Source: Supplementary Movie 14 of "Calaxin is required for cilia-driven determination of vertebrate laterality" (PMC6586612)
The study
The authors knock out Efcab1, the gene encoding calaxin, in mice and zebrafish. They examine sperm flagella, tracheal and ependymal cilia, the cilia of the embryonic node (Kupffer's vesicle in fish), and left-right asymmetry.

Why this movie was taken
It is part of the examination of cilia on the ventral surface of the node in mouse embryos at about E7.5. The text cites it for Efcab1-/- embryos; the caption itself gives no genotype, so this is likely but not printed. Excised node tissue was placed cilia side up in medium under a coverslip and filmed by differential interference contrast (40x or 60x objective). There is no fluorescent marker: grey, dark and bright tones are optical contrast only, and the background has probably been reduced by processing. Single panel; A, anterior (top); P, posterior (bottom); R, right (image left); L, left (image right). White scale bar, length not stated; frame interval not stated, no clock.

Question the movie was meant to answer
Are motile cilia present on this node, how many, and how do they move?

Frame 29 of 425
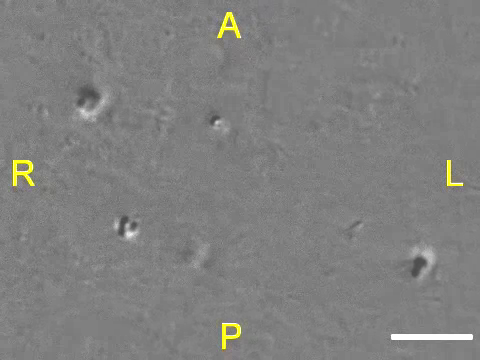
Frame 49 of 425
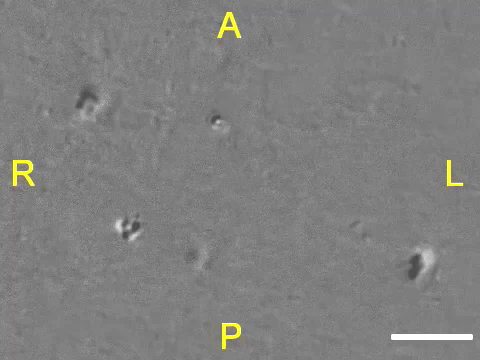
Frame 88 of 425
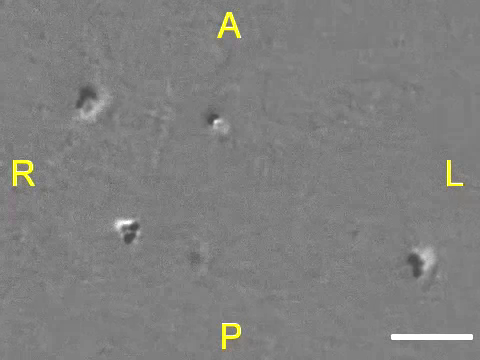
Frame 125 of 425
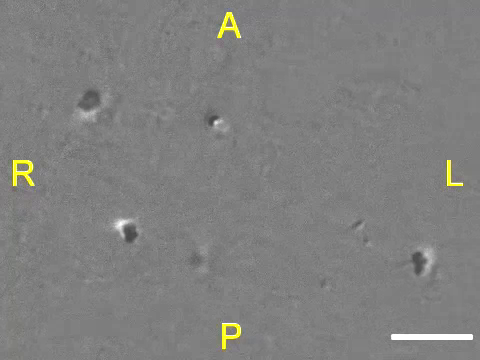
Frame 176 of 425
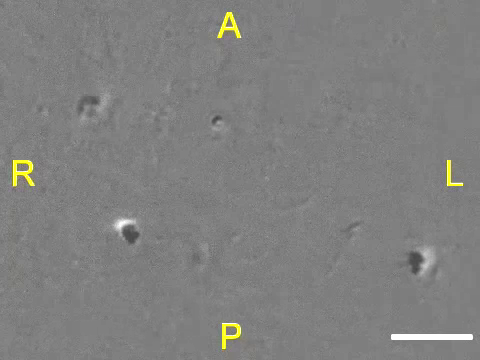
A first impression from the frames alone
One cilium changes rotational sense and has a shuttling phase, while its pace stays near 20 frames. Seen: the mark stays at one place but turns counterclockwise to about frame 95, then clockwise, shuttles between two postures around frames 207-260, and resumes clockwise turning. The round trip stays near 20 frames in all modes. Wild-type nodal cilia hold one sense (established). Inference: the oscillator that times dynein-driven bending seems intact, while the order in which sliding passes round the doublets is not fixed. Patchy outer-arm dynein could do this. Genotype is unconfirmed.

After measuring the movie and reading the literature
Two mutant node cilia keep reversing their rotation
In one movie of a mouse embryo presumed to lack calaxin, both cilia that could be read whirl one way for several turns and then the other way, while none of 25 cilium sites in the normal mouse movie showed sustained turning in both directions.

What cannot be tested comes first. The genotype of Movie 14 is not printed (the text cites it for the calaxin knockout), depth is not measured, nothing shows dynein, and there is one mouse embryo per condition. The cause is therefore inferred.

Mouse node cilia whirl clockwise seen from the ventral side. The target cilium does not keep that sense. Its streak pivots about one base and goes round counterclockwise until about frame 94, then within a few frames turns back and goes round clockwise until about frame 205. It then makes a narrow loop and two opposite sweeps, and later turns mostly clockwise but raggedly. The first reversal holds for all five base positions tried. The brief second counterclockwise sweep passes the bout rule at only one of five, so it is less secure.

The pace is not quite constant: 23-25 frames per cycle counterclockwise, 17-20 in the first clockwise bout, and 14-32 elsewhere. Beating survives the reversals, but timing and order are not shown to be independent.

Both readable cilia in the movie switch, 2 of 2, at different times, which argues against a reversed film or shared flow. In wild type, I applied the same rule to all 25 sites without choosing the clear ones. None has bouts of both senses; one weak site has a single 16-frame counterclockwise bout, similar to a 20-frame false one in an empty patch. An earlier centroid measure did give false reversals at faint wild-type sites and is not relied on alone.

In the fish movies, whose genotypes I infer, 2 of 2 cilia in Movie 18 switch, though one fails at one of five base positions; 0 of 2 in Movie 17 do. Movie 19 repeats regularly but its sense could not be read.

The strongest rival is a tilting cone seen nearly edge-on, since counterclockwise loops are narrower and mostly up-down. The cilium does point to all four quadrants in both senses, which argues against it without excluding it. Overlapping cilia are also not excluded.

The paper reports irregular and often planar motion. Fig. 4g traces carry no time or direction, and Fig. 5g kymographs are single-line and cannot show sense. Rsph4a mutants show either sense by tissue. I found no report of runs of opposite sense within one node cilium, but only passages were read and Shinohara 2015 was unavailable. What is new is the signed time course; calaxin as the lock on sense, and patchy dynein, remain hypotheses.

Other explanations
(a) Projection of a tilted cone whose tilt changes (about 10%). For: CCW loops are narrower; the strongest direction in CCW frames is mostly up or down (0.37, 0.35) and less often left or right (0.16, 0.12); depth unmeasured. Against: all four quadrants are occupied in both senses (CW: right 0.33, down 0.16, left 0.25, up 0.26).
(b) Two overlapping cilia with fixed opposite senses (about 6%). Against: path continuous through the reversal at frames 89-98; more than one peak in 4% of frames (8% for the anterior cilium), against 0-4% in six wild-type rings. Not excluded at this resolution.
(c) Damage or excision in this one embryo rather than genotype (about 10%, may contribute). The wild-type node was also excised per Methods, but n is one embryo each.
(d) Reversed or spliced film (below 1%): the two cilia switch at different times; no jumps.
(e) Passive motion in flow (about 3%): asynchronous switches argue against it.
(f) Tracker error: the centroid measure DOES give false reversals on faint or crowded wild-type sites, so it cannot be used alone. The kymograph rule gives one false 20-frame CCW bout in an empty patch and one 16-frame CCW bout at a weak wild-type site (322,133). The target's early CCW bout is 49-65 frames at all five bases, well above these.

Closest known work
Nearest opened: PMC6586612 (source, selected passages, Figs 4 and 5): same cilia, irregular or planar; fish cilia irregular. What is left as new is the signed time course: runs of opposite sense within one cilium.
PMC10139691 (opened, passages): calaxin-/- KV cilia slower or irregular; no sense in passages read.
PMC6008050 (opened, passages): rotating/irregular/immotile classes; no sense in passages read.
PMC7147805 (opened, passages): Rsph4a KO trachea cilia clockwise, 27% of oviduct cilia anticlockwise; opposite senses by tissue, no switching described in passages read.
PMC3866868 (review, opened, passages): wild-type node cilia clockwise from the ventral side.
PMC4519062 (search result only, not opened): Dnah11 lrm5, node cilia affected; motion details not read.
Shinohara 2015 (Dev Cell, cited in PMC7147805; not available): node-cilia rotation and instability; the likeliest place for an earlier report of reversal.

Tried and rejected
View_frames at gain 3 saturated. Centroid tracking of 25 wild-type sites gave false reversals at faint or crowded sites and was replaced by the kymograph rule on all 25. Under that rule wild-type sites vary: fraction CW falls to 0.77-0.78 at several weak sites and 0.44 at (322,133), with one site (195,345) giving no bout. Mutant 'mid', 'arc' and 'blob' sites were not readable. Movie 16 bead tracks uninformative. Movie 19: the two cilia sites repeat regularly but give mainly CCW index with CW bouts at one shifted base; chevron or double bands, so no sense claimed. Movie 17's second cilium is 80-97% CW with gaps. FFT periods by mode too coarse. No frame rate printed for this movie, so no Hz given.

